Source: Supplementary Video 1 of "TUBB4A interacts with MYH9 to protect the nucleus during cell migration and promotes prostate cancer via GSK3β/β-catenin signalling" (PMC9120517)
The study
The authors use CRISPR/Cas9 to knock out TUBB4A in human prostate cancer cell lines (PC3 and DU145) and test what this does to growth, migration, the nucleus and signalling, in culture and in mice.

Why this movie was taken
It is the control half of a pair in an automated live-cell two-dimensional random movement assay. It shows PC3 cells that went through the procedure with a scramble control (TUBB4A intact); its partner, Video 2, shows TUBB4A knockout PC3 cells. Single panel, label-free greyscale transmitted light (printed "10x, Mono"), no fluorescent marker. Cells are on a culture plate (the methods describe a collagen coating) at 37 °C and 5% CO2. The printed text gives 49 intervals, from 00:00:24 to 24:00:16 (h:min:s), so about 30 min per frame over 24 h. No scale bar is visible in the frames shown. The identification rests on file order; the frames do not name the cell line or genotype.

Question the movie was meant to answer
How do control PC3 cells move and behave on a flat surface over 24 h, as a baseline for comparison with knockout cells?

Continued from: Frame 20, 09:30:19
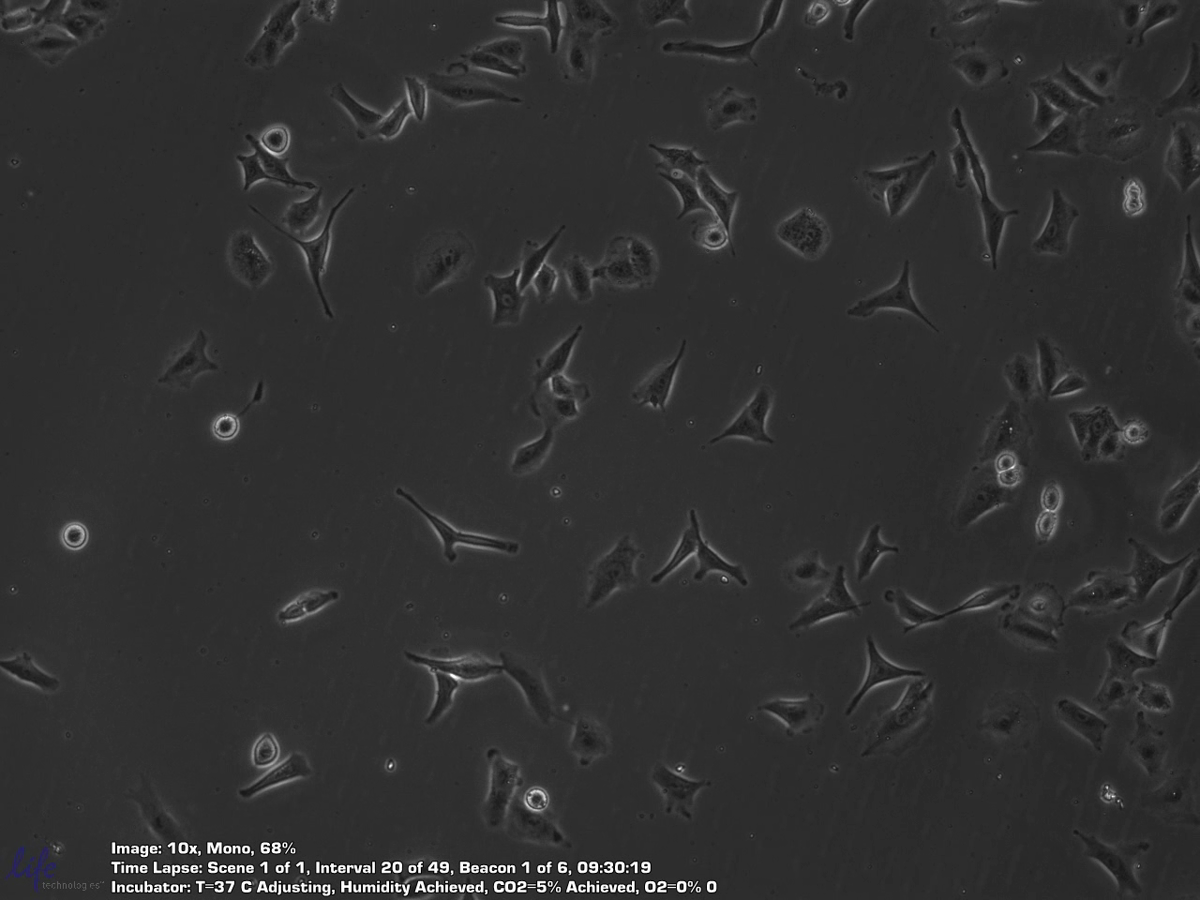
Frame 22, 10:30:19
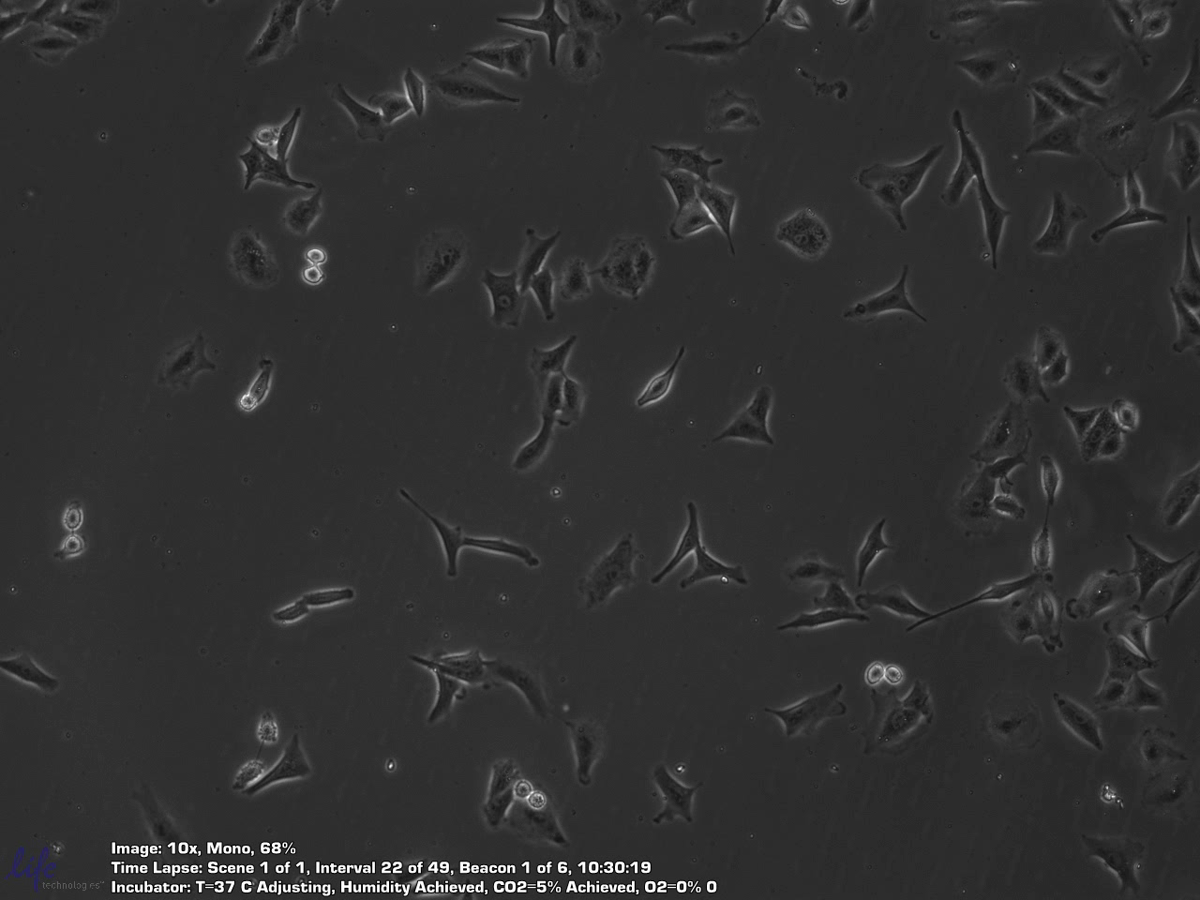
Most of the cells that had recently rounded were mitotic: five of those spheres are paired by 10:00, confirming the rise in division. Two cells with long arms, one at upper left and one at lower right, also go from spread at 09:30 to teardrops at 10:00 and pairs at 10:30.

The left-side sphere tied by a thread to its dark tip splits by 10:00, and one daughter then lies stretched to that tip while its sister stays a bead. The preserved adhesion probably gave it a ready track for respreading.

The pair on flat neighbours has now spread among them, so limited substrate access caused at most a brief delay. The upper-right pair and the teardrop's daughters have elongated too, whereas the isolated left pair remains compact despite open substrate, so free space alone does not set respreading speed.

The sphere in the upper central cluster flattens without a resolvable split. Interphase cells still mainly remodel their processes, with little net travel.

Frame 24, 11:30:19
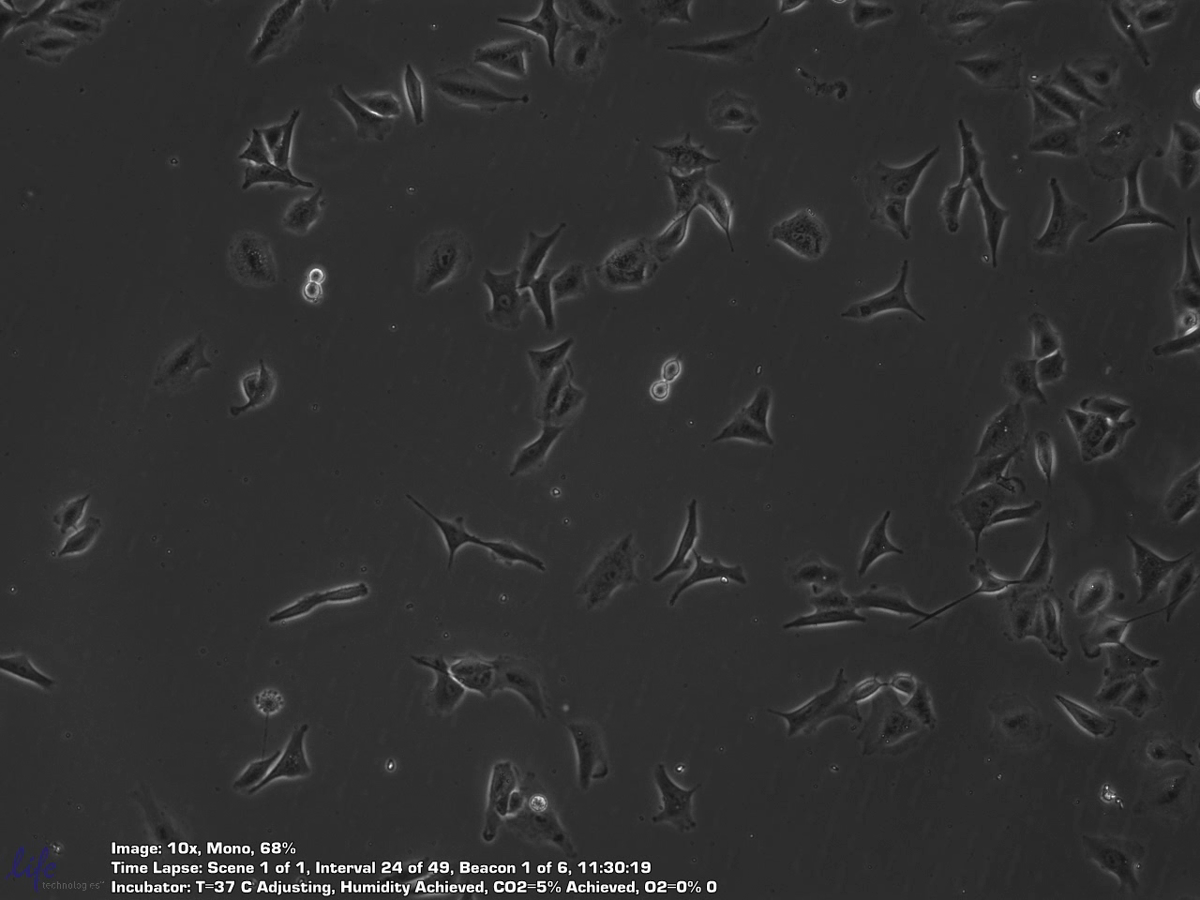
The control cells have shifted from entering mitosis to recovering from it. Only one new division is clear: the isolated central spindle is a sphere at 11:00 and two cells at 11:30. Many earlier daughters are rebuilding adhesions and interphase shape, probably as their spindle microtubules reorganise and actin protrusion resumes. The isolated left pair begins flattening by 11:00 and is two short spindles at 11:30, so it was delayed rather than blocked.

Two pairs already split at 10:30 now diverge. The lower-right daughters flatten beside neighbours, joined by a thin strand, while the isolated upper-left pair stays compact. Nearby cells might help respreading, but two pairs cannot show it. Sisters also differ: on the flat cells near the bottom, one daughter flattens while the other remains a bead.

At right, end-to-end daughters draw apart on a fine thread, either a persistent intercellular bridge or a retraction fibre. In the upper central cluster, one cell extends to touch its ruffled neighbour; elsewhere, interphase travel remains small.

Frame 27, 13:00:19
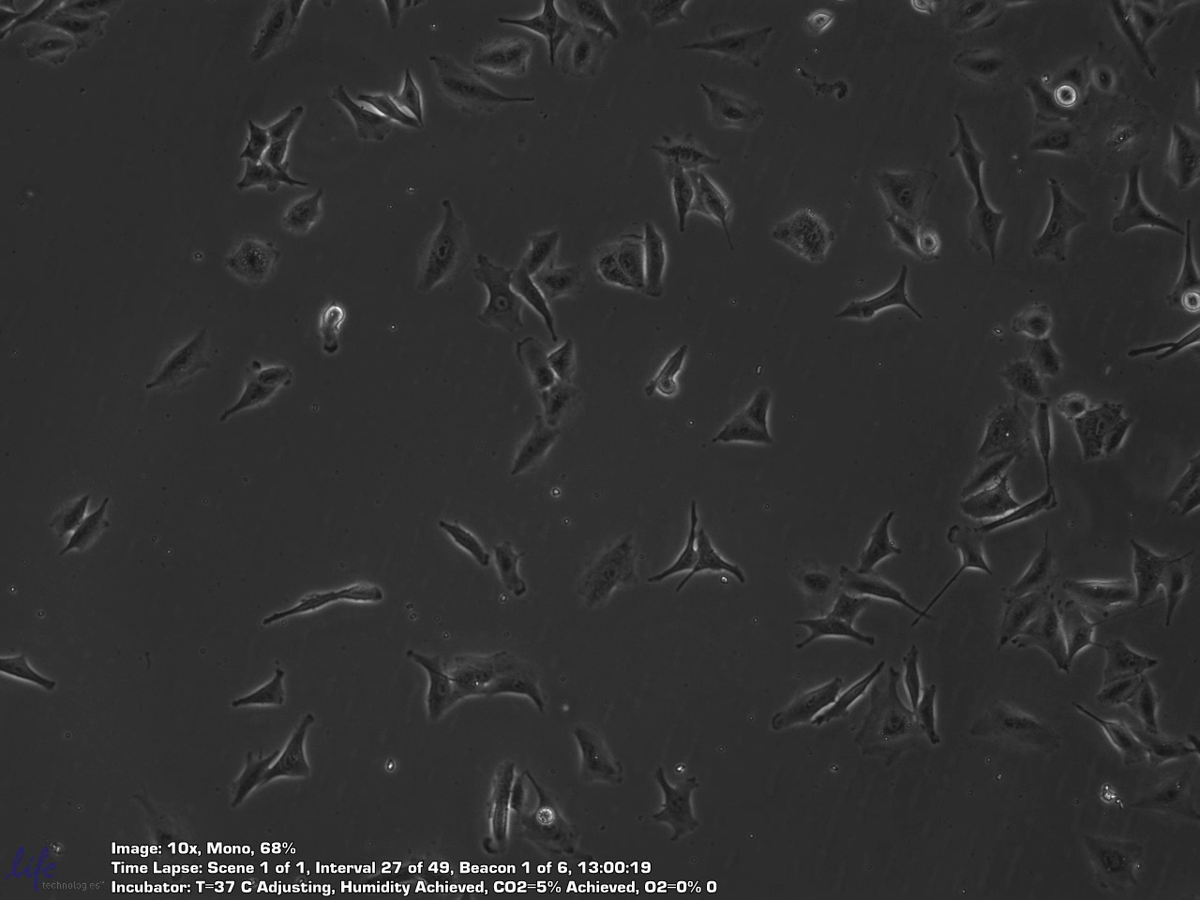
The population is mostly readhering and rearranging contacts, with no clear new split. The ragged round cell tethered by a thread at lower left flattens by 12:30 into a small triangular cell and the thread disappears, so delayed respreading can still succeed. In the isolated central pair one daughter becomes a spindle while its sister stays a bead. The upper-left pair appears as one bright body from 12:00, later growing a flatter end; overlapping sisters are likely, but failed cytokinesis with fusion cannot be excluded.

Some interphase cells now visibly travel. The bridging cell in the upper central cluster leaves its trio and lies against the ruffled neighbour by 13:00, probably by releasing rear adhesions under myosin II tension. A long-tailed cell at right breaks one contact and sends a new process upward while its tail tip stays anchored. The end-to-end pair left of centre retracts its long process and separates.

At right, a slim spindle rounds by 12:30 and shifts against neighbours; a clustered cell rounds by 13:00. Mitosis is plausible but unproven in both.

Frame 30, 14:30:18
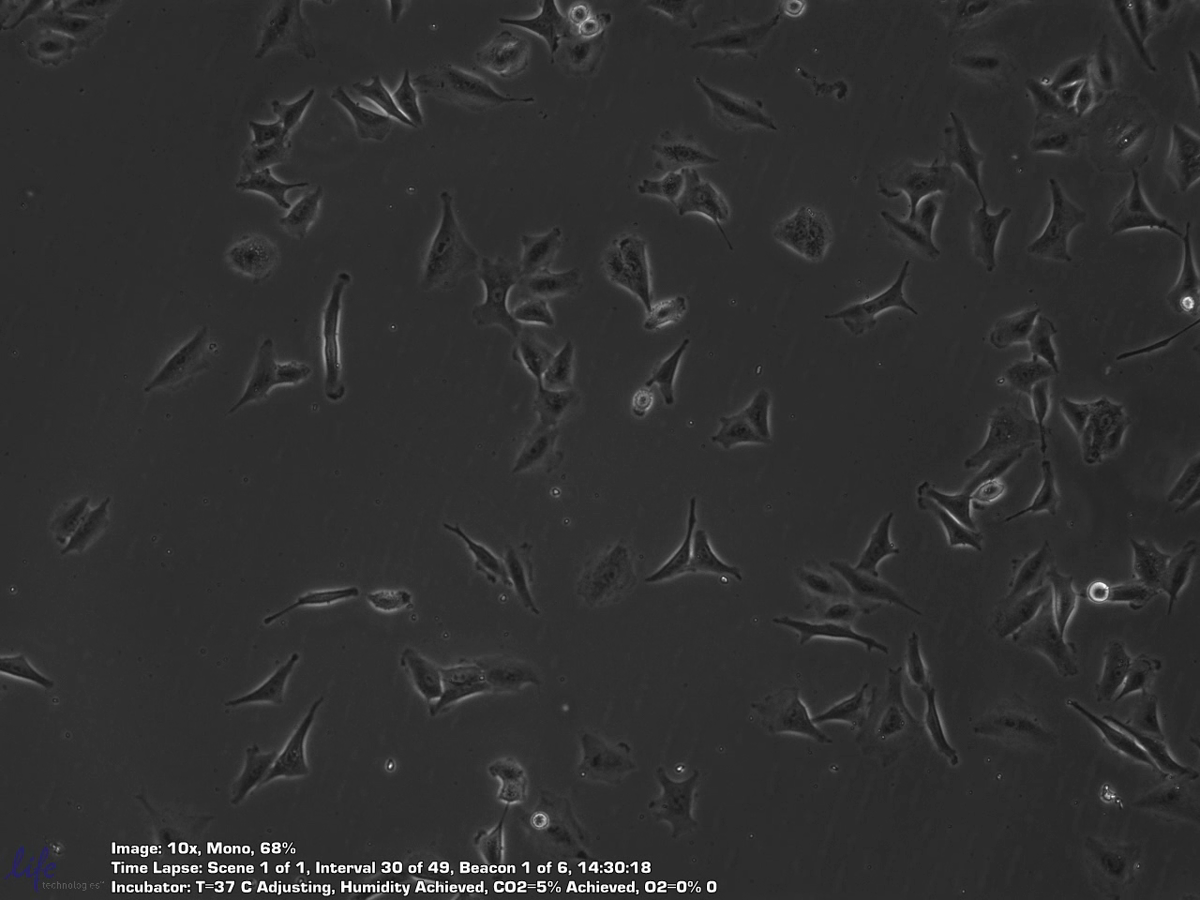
Division has resumed alongside readhesion. In the right-hand group, a cell still spread at 13:00 is a sphere at 13:30 and two cells at 14:00; by 14:30 one daughter appears flattened while its sister stays compact, again showing unequal recovery. A sphere at the top splits by 14:00, and the one in the upper-right cluster by 13:30, so its earlier rounding was mitotic.

The neighbouring long-tailed cell keeps its tail anchored through 14:00, then loses it by 14:30 as its body shortens. This abrupt step suggests myosin II tension finally overcame rear adhesions, with adhesion disassembly probably helping.

The upper-left bright body stretches into one long, blunt spindle. It has recovered adhesion, but aligned sisters and a fused binucleate cell remain indistinguishable. At lower left, a long body resolves into a spindle and an oval cell without rounding, so overlapping neighbours, perhaps sisters, probably parted. The migrant beside the ruffled cell becomes a ragged sphere, then an oval; mitosis is unproven.

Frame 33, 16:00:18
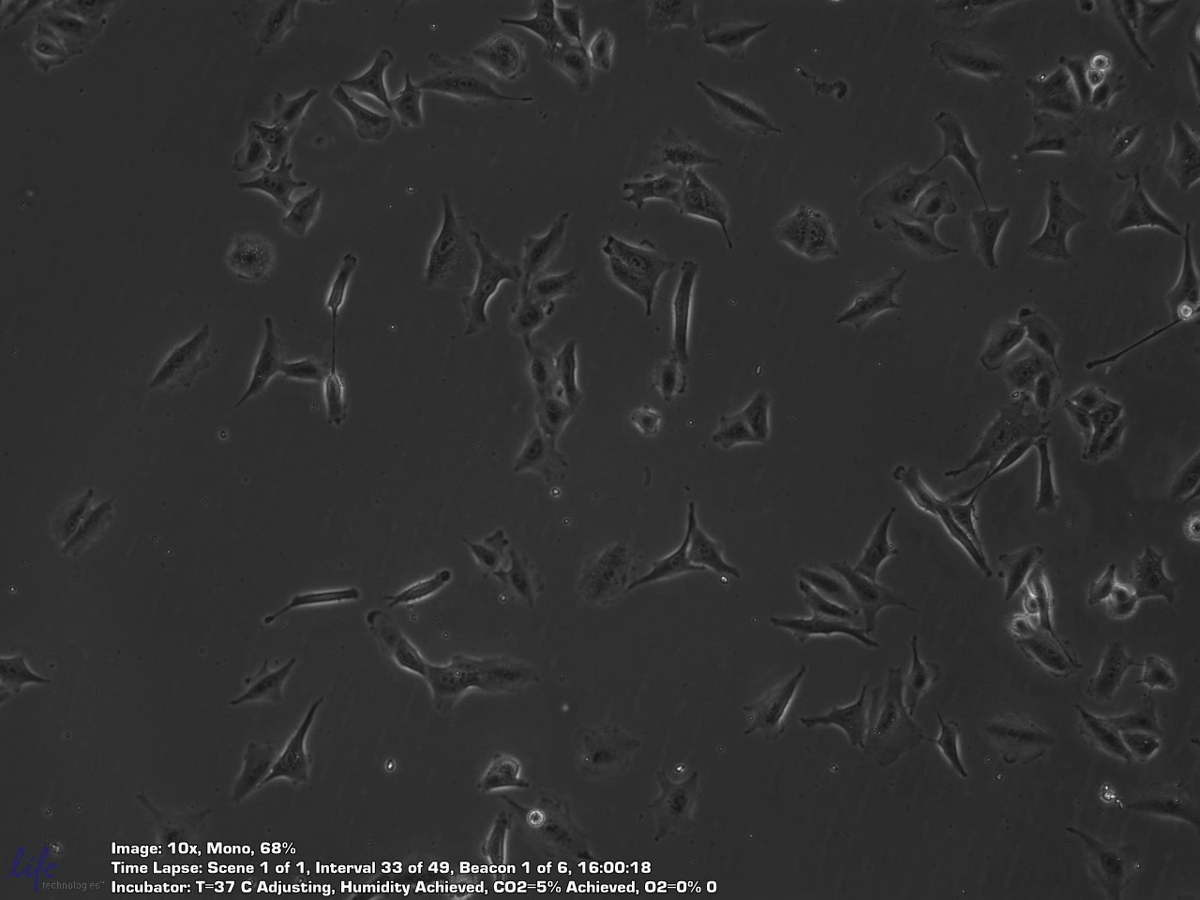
The control cells are finishing separations begun hours ago while a few still enter mitosis. The upper-left blunt spindle narrows at its middle by 15:30 and is two bodies joined by a fine thread at 16:00. Since this pair had already split at 10:30, delayed sisters fit better than a fused binucleate cell, although traction tearing a fused cell apart remains possible. Opposing crawling probably stretches the link, perhaps a persistent intercellular bridge.

In the lower-right cluster, a spread cell rounds at 15:00 and is two spheres at 15:30. The nearby bright sphere is two at 15:00, and one daughter is flattening by 16:00. The upper-right cluster also rounds again and shows a pair.

The central pair's lagging bead begins to spread at 16:00, more than four hours after division, so respreading time varies widely. The migrant beside the ruffled cell elongates into a long spindle without dividing, which makes its earlier rounding probably temporary detachment rather than mitosis.

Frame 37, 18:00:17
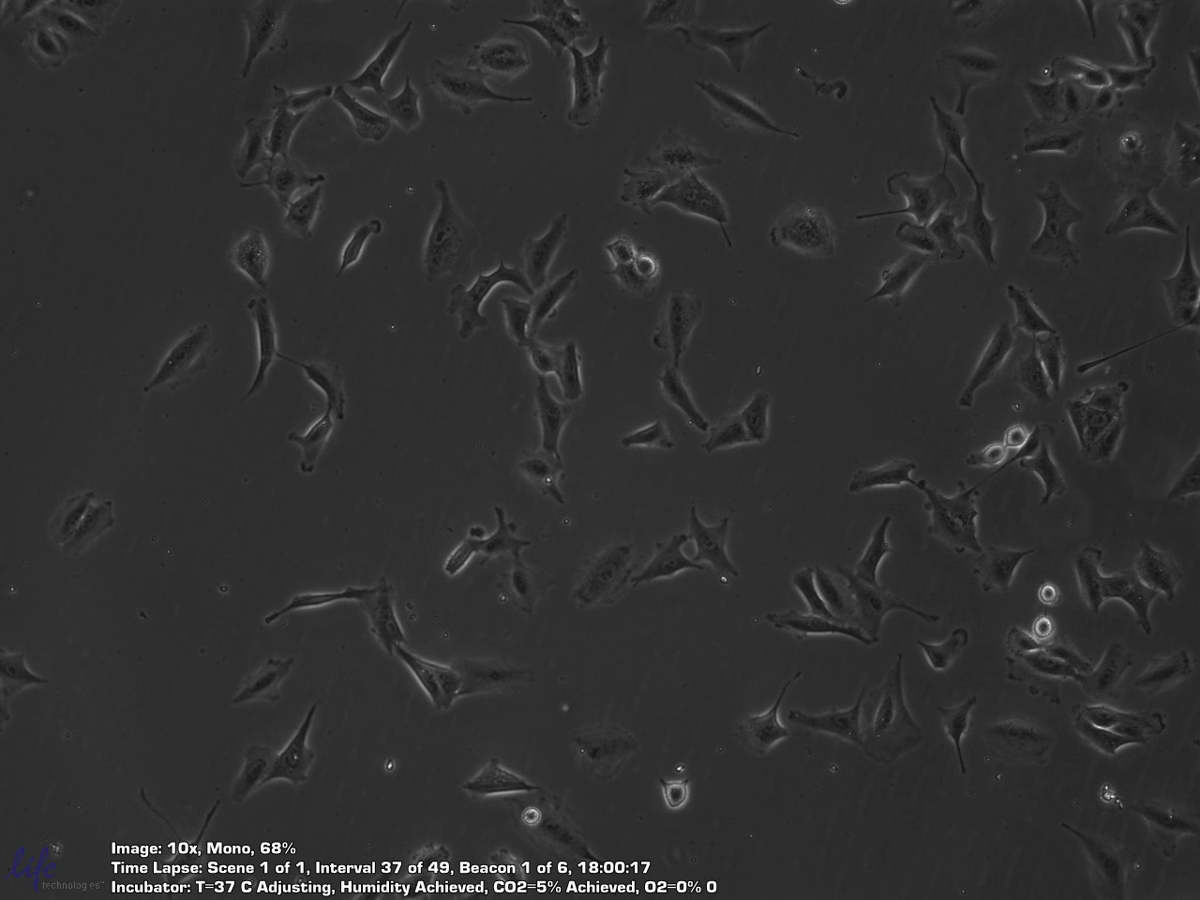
Three more control cells divide, while separations and respreading begun hours ago reach completion. The ragged flat cell in the right-hand group is still spread at 17:00, a bright lens at 17:30 and a touching pair at 18:00. The large central triangular body contracts from 16:30 and proves to be two overlapping cells: one is a sphere at 17:00 and two at 17:30, while its partner stays flat beneath. The new daughters remain compact. A lower-right sphere also splits by 17:30. A spread cell near the bottom has newly rounded, its division unproven.

In the upper central cluster, the tailed cell that formed where two sisters merged shows two distinct nuclei inside one outline by 18:00, which favours failed cytokinesis over overlap.

The fine thread joining the upper-left pair is gone by 16:30, and the upper cell at once shortens, then respreads as a spindle. Release of tension probably caused that recoil, whether an intercellular bridge or a retraction fibre gave way. The central lagging bead flattens into a small triangular cell, so its adhesion was delayed, not lost.

Interphase cells travel modestly: one blunt spindle crawls about a body length to a nearby cluster, and the granular round cell polarises into a teardrop, probably as protrusion becomes confined to one side.

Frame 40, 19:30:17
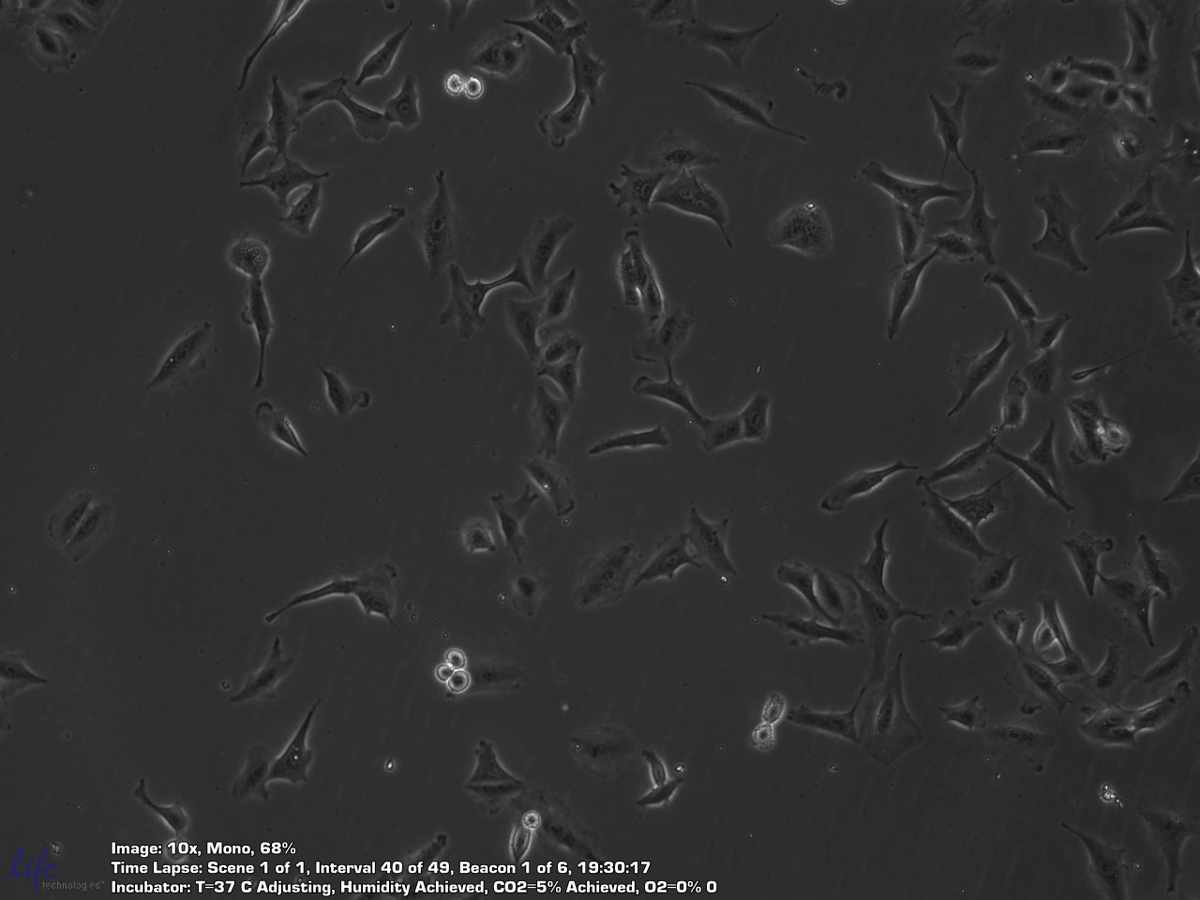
Mitotic entry rises again, and this time several daughters readhere quickly. The bottom cell that had rounded by 18:00 is two at 19:00 and two slim spindles by 19:30. The tailed cell to its right goes from spread to sphere in 30 minutes, splits by 19:00, and its daughters already have spreading, ragged edges. A spread cell at the top rounds by 19:00 and is a pair at 19:30.

Left of centre, two closely apposed spread cells, separated by a visible boundary at 18:30, both round into large touching spheres by 19:00. At 19:30 they are three: one cell has divided into two smaller spheres while the other is still mother-sized. Neighbours that may themselves be sisters have therefore probably entered mitosis nearly together; tripolar division is not needed to explain the count.

The central body's compact daughters are flat and parallel by 18:30, and the lower-right spheres have spread among neighbours. The right-hand pair pulls into two crawling cells still joined by a fine thread. Among interphase cells, the curved pair at left breaks apart, and the teardrop touches the spindle below, rounding up again.

